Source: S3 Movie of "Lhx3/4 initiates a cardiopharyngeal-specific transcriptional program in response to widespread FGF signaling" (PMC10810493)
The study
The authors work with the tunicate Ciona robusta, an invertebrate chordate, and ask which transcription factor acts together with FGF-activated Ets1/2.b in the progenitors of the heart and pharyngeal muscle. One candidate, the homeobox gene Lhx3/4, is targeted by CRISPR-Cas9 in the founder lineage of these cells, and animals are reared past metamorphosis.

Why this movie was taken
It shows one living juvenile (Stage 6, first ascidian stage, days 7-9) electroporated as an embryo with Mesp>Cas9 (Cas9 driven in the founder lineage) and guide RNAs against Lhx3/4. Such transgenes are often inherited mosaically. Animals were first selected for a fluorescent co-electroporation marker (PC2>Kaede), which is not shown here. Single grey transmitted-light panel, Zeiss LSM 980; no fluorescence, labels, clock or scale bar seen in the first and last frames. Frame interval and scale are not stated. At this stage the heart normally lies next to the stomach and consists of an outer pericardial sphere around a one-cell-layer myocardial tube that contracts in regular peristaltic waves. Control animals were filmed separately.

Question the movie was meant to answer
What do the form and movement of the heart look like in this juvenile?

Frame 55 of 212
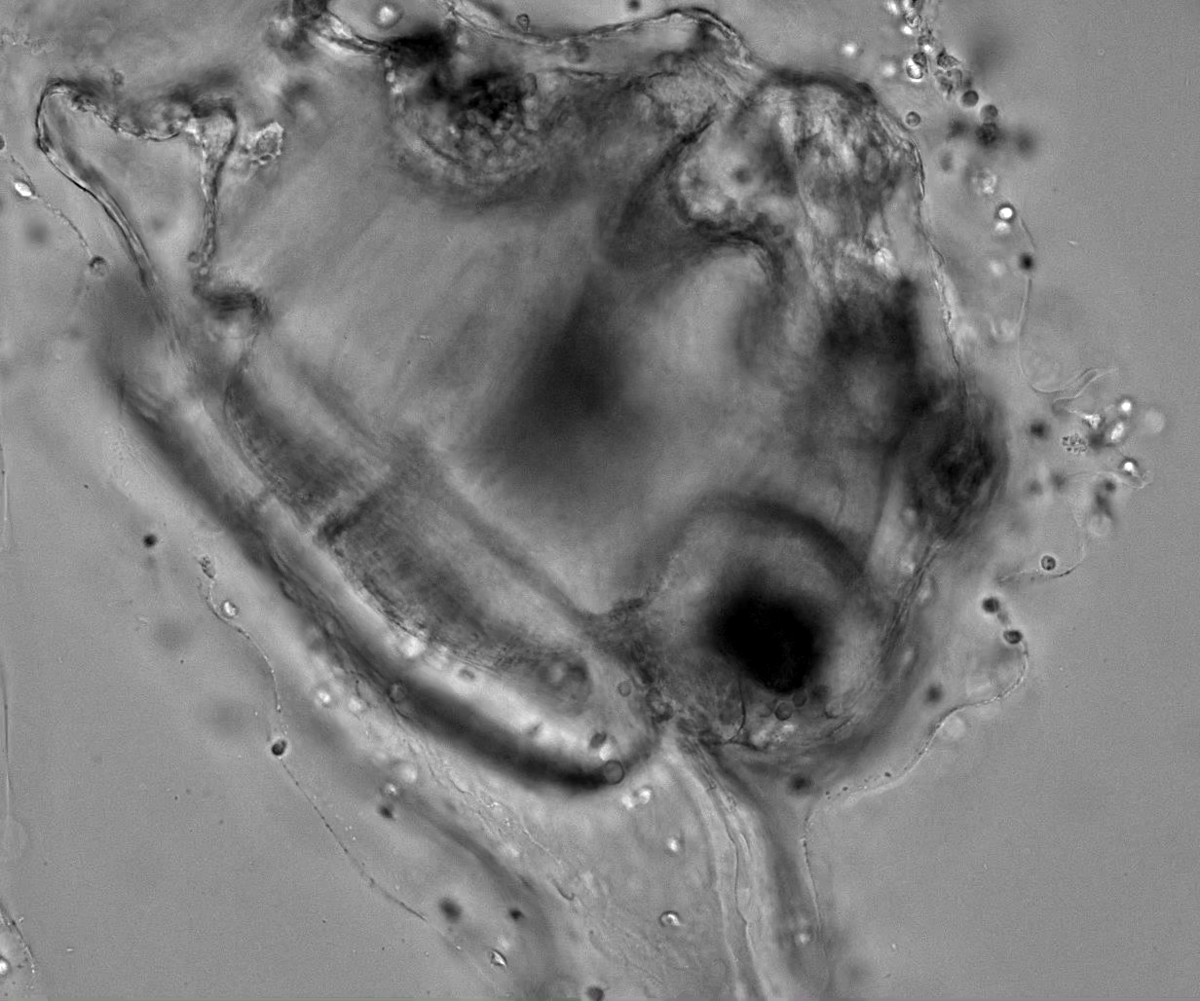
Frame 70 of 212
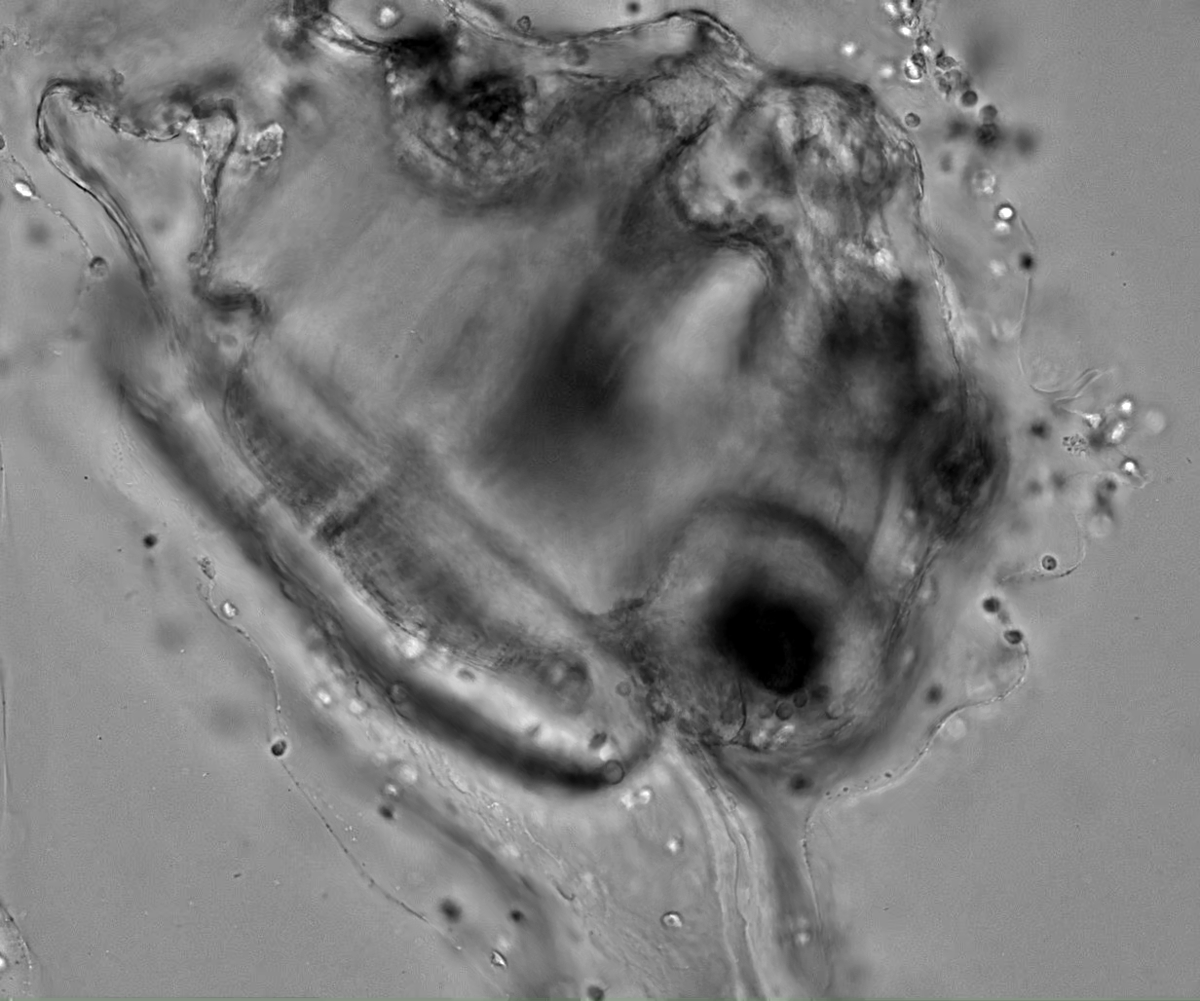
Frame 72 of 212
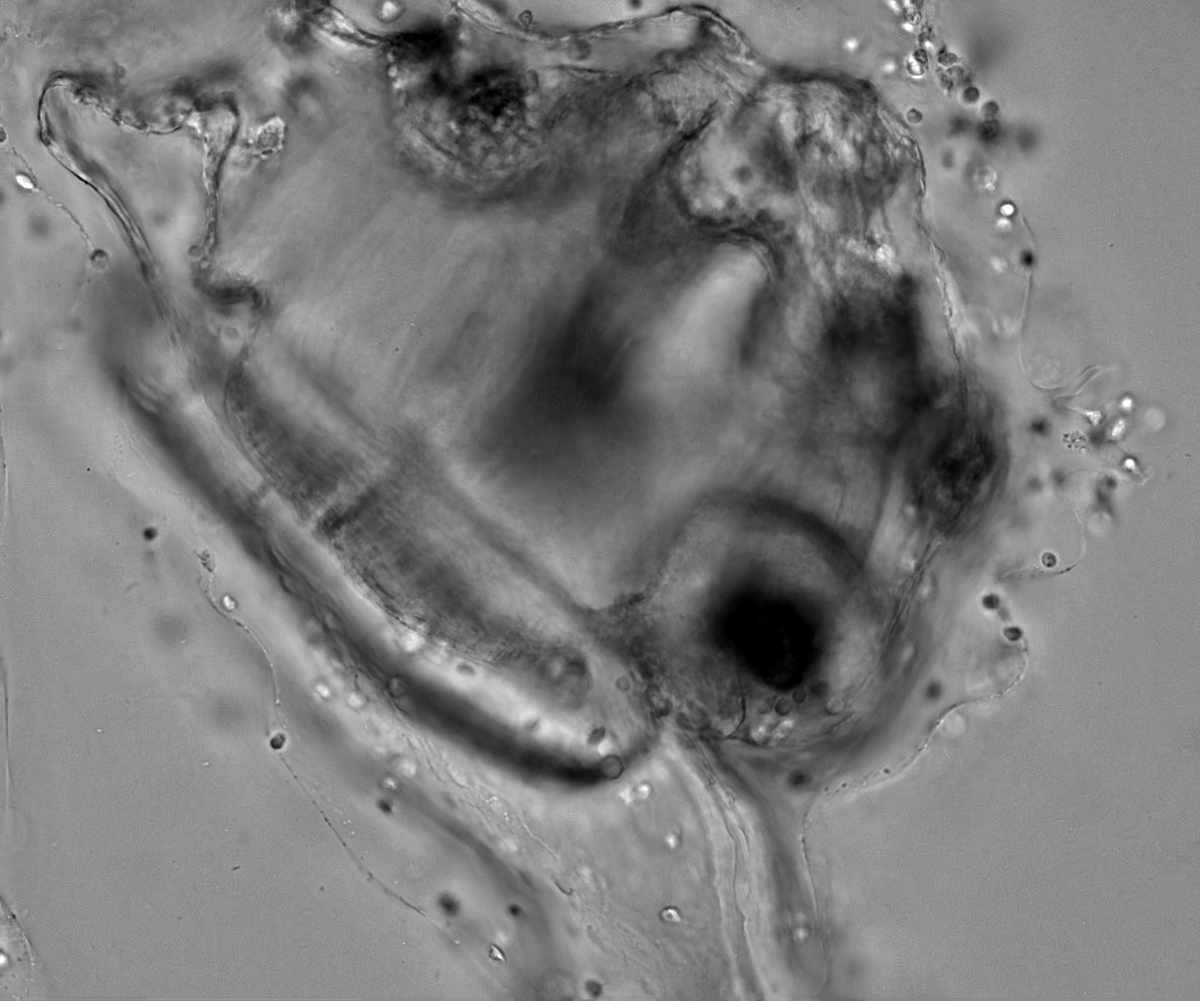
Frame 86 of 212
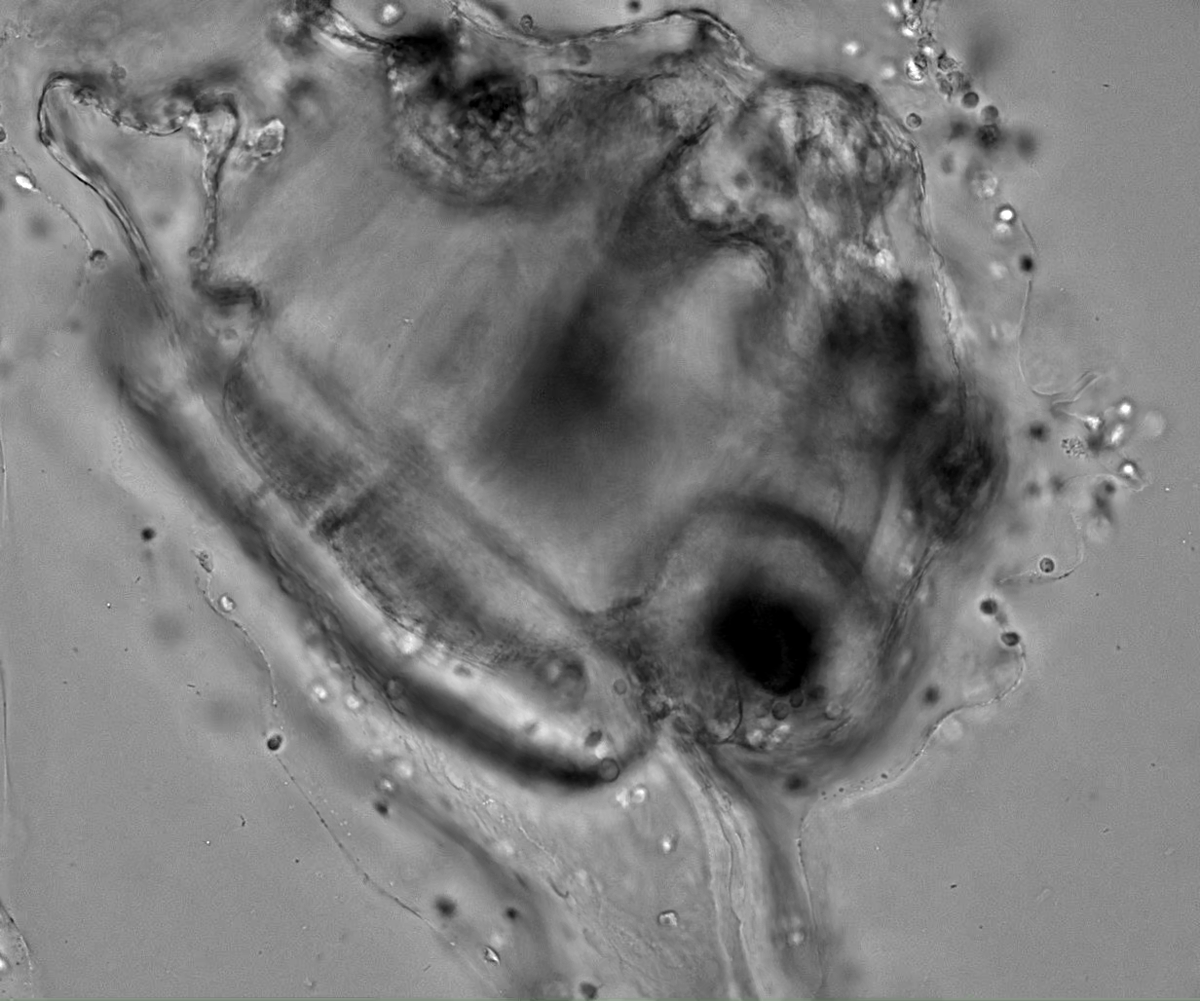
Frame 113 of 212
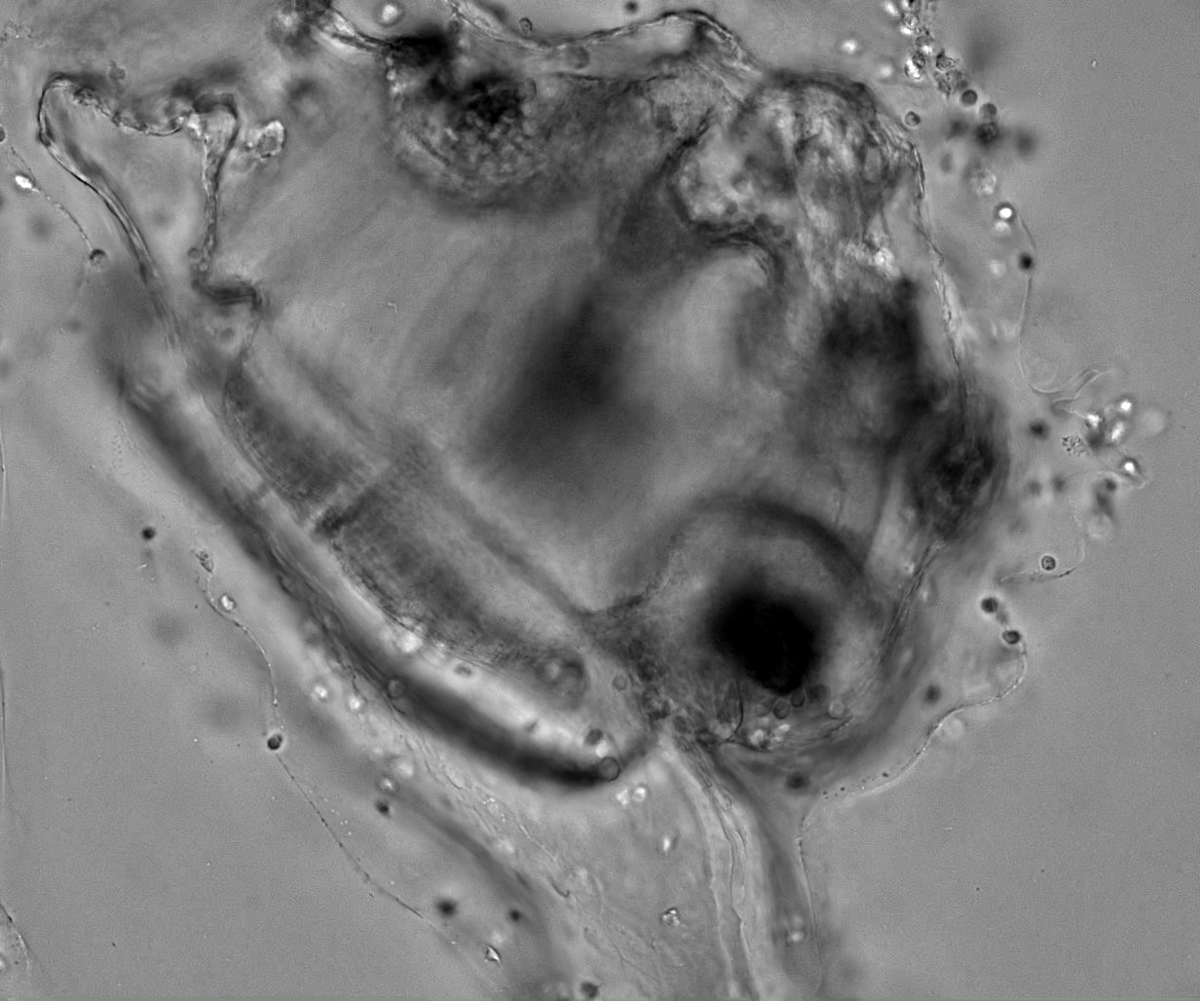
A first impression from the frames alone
The leading site may switch as the rhythm changes from frequent to sparse beats, suggesting two pacemaker sites in the rudiment. Seen, by the timings in the notes: the base leads at 40, 46, 92 and 99, when beats are about 5-8 frames apart. The centre leads at 105, 142 and 168, and the intervals after those beats are 11 to 26 frames. The change of leader near 105 therefore comes just before the slowing. Established: ascidian hearts periodically reverse beat direction. Inference: the small remnant may keep two competing initiation sites, one faster than the other, so that reversal-like switching survives without a proper tube. The leads are near or below one frame and few beats could be ordered, so confidence is low.

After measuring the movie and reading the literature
Malformed heart's beats change starting end
In one young sea squirt given CRISPR guides against Lhx3/4, one end of the small misshapen heart moves first in most of the 22 filmed beats, but in 5 beats, all in the later part of the film, the other region moves first, switching back and forth and not once when the rhythm slows.

What is untested comes first: where each beat starts electrically, whether another such animal does the same (only one was filmed), and whether controls differ (tried, not resolvable at this frame rate).

The Ciona heart is normally a one-layer tube that squeezes in waves and periodically reverses direction, because it has a pacemaker at each end (review PMC5715705). This juvenile was given CRISPR guides against Lhx3/4, and its heart is a disorganised strip pressed against the stomach. The first reader thought the leading site moved from base to centre near frame 105, as beats became sparse.

The beats are real. After registration, 22 contractions stand out in the strip, and control patches show none. The whole-frame signal instead carries a 30-frame compression rhythm and two body squeezes, so I measured local motion.

The order reverses. By half-rise the base leads 17 of 22 beats and the centre 5: 87, 105.5, 143, 169 and 191. All seven beats ordered by the first reader are confirmed. At frame 104 the centre is at half its peak and the base has not moved; at frame 40 the base is at 98% and the centre at 42%. Optical flow agrees in sign for 21 of 22 beats, and a template-free half-rise in all 16 tested.

Some measurements are weaker. By centroid the base leads only 14 of 22. Beat 169 reverses in only part of the strip, and neighbouring regions do not always follow the centre. The template-free centroid disagrees at 33.5. Noise within the centre can reach 0.7 frame, so the first fast beats are unresolved. Reversal is strongest in 105.5, 143 and 191.

There is no single switch near 105. Beat 87 is already centre-led, 93 and 100 revert, and the base leads three of the six beats from 117 on. The pause at 54-73 follows a base-led beat. Intervals look longer after centre-led beats (p=0.03, uncorrected), but not within the last ten beats (p=0.56).

The best reading, which is inference, is two competing initiation sites, a malformed version of the normal arrangement. Variable conduction from one pacemaker, or two loosely joined pieces, are not excluded.

S2 shows no comparable beating while steady. The paper says only 'abnormal peristalsis', and Fig 3 gives no timing. Corella reverses after about 180 beats; switching between adjacent beats is what is left as new, although the 1960s originals were not read. The next test is fast calcium imaging of several such juveniles and controls.

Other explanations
1. One pacemaker with variable conduction or exit path through disorganised muscle (about 25%). For: disorganised tissue (paper text, Fig 3M); beats 87 and 169 reverse only partly, and E sometimes leads independently. Against: block-wise reversal in 105.5, 143 and 191. Not excluded.

2. Two separate, loosely coupled muscle pieces, not two ends of one tube (about 13%). For: two blocks from beat 40 on; the Fig 3M legend mentions a second small heart on the other side of the stomach in another sample. Against: they beat together within about a frame every time.

3. Artefact: codec, raster scan, registration or waveform shape (about 7%). For: change peaks recur every 30 frames, beat 87 lies 3 frames from one, and within-centre noise can reach 0.7 frame. Against: the other four centre-led beats lie 7-14.5 frames away; the regions are about 38 of 1001 rows apart, so a full-frame raster would give about 0.04 frame (inference); flow and raw values agree. Body squeezes at 70-71 and 147-148 were left out of the fits; 143 precedes one by 3-4 frames.

4. A single regime switch that causes slowing, as first proposed: not supported (87, 117, 184, 202).

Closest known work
Nearest: PMC5715705 (opened), review of cardiac pacemaker evolution: Ciona has two independent myogenic pacemakers, at the anterior and posterior openings of the heart, with alternating direction and no clear dominant one, citing Anderson 1968 and Kriebel 1967-68 (originals not read). Same: two initiation sites and reversal. Left as new: motion order that switches between adjacent beats in one malformed remnant (5 of 22 beats reversed).

PMC5160921 (opened), Corella: reversal about every 4 min or 180 beats. Same: reversal. Differs: long one-way runs in a normal adult heart.

PMC5023151 (opened), Ciona heart review: rhythmic, directional contractions that can reverse; contribution of heart precursors to pacemakers unresolved.

PMC10965623 (opened), ligated Ciona hearts: keep beating; no beat order in the passages read.

PMC10810493 (source): abnormal peristalsis only.

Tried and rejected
Whole-frame difference as a beat signal was rejected: it is dominated by a 30-frame codec rhythm and two body squeezes. Fourier rate was of little use because the rhythm is irregular. The switch-at-105 model was rejected, and leader predicting next interval was confounded with time. Preceding interval was unrelated (p=0.24). Within-region split lags served as the noise floor and were large within the centre. The control direction comparison was inconclusive at this frame rate. I first suspected the sub-frame leads were noise; for 105.5, 143 and 191 all measures agree.

